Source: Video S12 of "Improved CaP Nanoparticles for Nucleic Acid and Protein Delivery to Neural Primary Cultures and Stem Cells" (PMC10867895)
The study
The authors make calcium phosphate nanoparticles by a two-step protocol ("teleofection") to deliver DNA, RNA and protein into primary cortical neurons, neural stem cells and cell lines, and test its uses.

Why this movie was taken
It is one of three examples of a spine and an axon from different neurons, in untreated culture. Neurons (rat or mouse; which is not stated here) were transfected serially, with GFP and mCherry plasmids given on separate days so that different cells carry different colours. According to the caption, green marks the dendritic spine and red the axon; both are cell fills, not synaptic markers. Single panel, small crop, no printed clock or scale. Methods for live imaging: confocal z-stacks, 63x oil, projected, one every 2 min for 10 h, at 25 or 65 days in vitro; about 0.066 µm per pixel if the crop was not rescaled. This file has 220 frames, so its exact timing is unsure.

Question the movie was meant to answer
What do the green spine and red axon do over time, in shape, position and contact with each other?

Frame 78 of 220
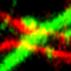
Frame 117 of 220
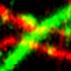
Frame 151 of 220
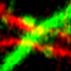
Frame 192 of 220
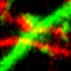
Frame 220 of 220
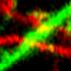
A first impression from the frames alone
The axon signal covers an already dimming spine head and leaves a patchy, partly ring-like double-labelled cap. Frames: at 188-194 mCherry forms a band beside the GFP head. By 201 it lies over the head in curved strands, and at 207-220 the head is a dim double-labelled cap, with a dark hole between cap and dendrite at 220. The dendrite and the shaft crossing stay sharp, so the whole field did not refocus. Established: axons and spines can invaginate into each other, but known spinules are much smaller than this head. Inference: the axon may wrap, roll over or partly engulf a shrinking spine, or take up a piece of it. Local tilt in the projection could give the same picture.

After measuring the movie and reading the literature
Spine and axon jump together, then overlap
In one event in one movie, a slowly fading dendritic spine and the axon swelling beside it both shifted by about a third to half a micrometre within one or two frames, leaving the axon signal over almost the whole spine head; the flattened movie cannot show whether the axon wraps the spine or just lies above or below it.

The test that would decide between wrapping and simple overlap, the unprojected z-stack, is not available. What follows concerns one event, in 1 of 3 two-colour movies.

The spine head sits beside a red axon swelling and fades slowly over the second half. The first reader saw the axon signal cover it from about frame 192 and suggested wrapping, rolling over or partial engulfment.

The covering is real, but it is a sudden step. After registration on the dendrite and lower axon, mCherry over the head core goes from 81 in frame 198 to 217 in frame 199 and stays high. On the far side, where red never exceeded 17 in frames 101-196, it reaches 135 by frame 200. Frames 190-198 fit the old arrangement and all from 199 the new one, though eight early frames also fit the new one better. A step score peaks at 199 in both colours (8.05 and 5.25). The double-labelled share of the head rises from about half to 94-97%; it had been 55-70% earlier.

Mostly, this is movement. The later green head is the same shape translated about 5 pixels (r 0.96-0.98). Red moves the same way by nearly 7, with change of shape (r 0.87-0.89): about 0.3 and 0.45 micrometres if the pixel size holds. The old swelling position empties. The dark hole is a notch between the red arc and the dendrite; fine strands are not established.

Evidence against a pure shift: projected red rises about 40%, and far-side green rises with it, so spreading, rotation, a new lamella, wrapping, or a third double-labelled process remain open. A mobile orange object exists in S11, and the texture test did not separate these.

A focus change or splice is unlikely: shaft, lower axon, crossing and second spine keep their brightness, and S10 and S11, apparently the same field, show no comparable jump. But S10 green and the in-frame red control score slightly above their 95th percentiles at 199, so a small disturbance could have triggered the shift. Green declines gradually with no step loss, so nothing points to uptake of a spine piece. Attachment and cause are untested.

The paper says only that spines and axons move and often change connectivity; Fig. 3D shows an early-like still. Bouton enclosure of spine parts, and of whole spine-like structures at mossy terminals, is known from electron microscopy; the nearest filmed work marks boutons by vesicle protein. I found no such filmed case in a limited search. Joint shift with overlap about 65%; wrapping about 12%.

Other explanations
1) Wrapping or partial engulfment of the head, about 12%. Deciding test (z-stack) cannot be run. For: 94-97% of the head double-labelled, C-shaped red arc, red beyond the head, 40% more projected red. Against: translation reproduces the green; green has no step loss.
2) Axon growing a lamella or filopodium over the head, about 10%. For: more red area and signal. Against: the old swelling position loses red at the same frame.
3) A third double-labelled or autofluorescent process arriving, about 10%. For: about 8-10% of neurons carry both colours (Fig. 3C, read by eye); a mobile orange object in S11 at frames 155-208; the cap is orange (R 135, G 105); its red-green fine-texture correlation is 0.40 against 0.22 in the same head at 140-197; far-side green rises with red. Against: ordinary overlap at frames 90-110 gives 0.42, so that test does not discriminate; total green is 42 to 46, within its spread of 4.1.
4) Focus change, splice or bleaching, about 3%. Shaft, lower axon, crossing and lower spine keep their brightness; 199 is not among the largest whole-frame differences; S10 and S11, with similar jitter (zero-lag dx r 0.67 and 0.75, inflated by alternating stage jitter), show no comparable jump. For: S10 green at 199 and the in-frame red control slightly exceed their p95, so a small field disturbance at that time is possible, for example a bump that triggered the shift.

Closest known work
Nearest in method, opened in passages: PMC3197663, time-lapse confocal of GFP dendrites with labelled boutons in dissociated culture, which also discusses spine motility during contact. Same: simultaneous pre- and postsynaptic filming. Differs: axon marked by a vesicle protein; no axon covering a head in the passages read.
Nearest in structure, opened in passages: PMC5895750, review; spine-like structures invaginate partly or entirely into mossy terminals, and cup spines wrap small terminals. PMC7568603: electron microscopy of boutons engulfing spinules, about 6-11% of bouton area; fixed tissue, parts much smaller than a head. PMC9895827: review of spinules, trans-endocytosis and live imaging.
Left as new: one filmed sudden joint shift that turns a side-by-side projection into near-complete overlap. PMC8180840 and PMC9403541 were seen only as search results.

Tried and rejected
First registration hit its search limit and was redone. Red-green texture correlation, to detect one double-labelled object, did not discriminate. A field-wide focus change or splice as the whole cause was tested with in-frame controls and S10/S11 and rejected, although two control scores slightly exceed their p95. Slow encroachment from frame 192 was rejected: frames 190-198 match the old pattern. Green uptake by the axon: no step loss of green at 199, and no green object seen leaving. The two GFP-only movies have no red axon to compare. Not run: depth test, no stack available.

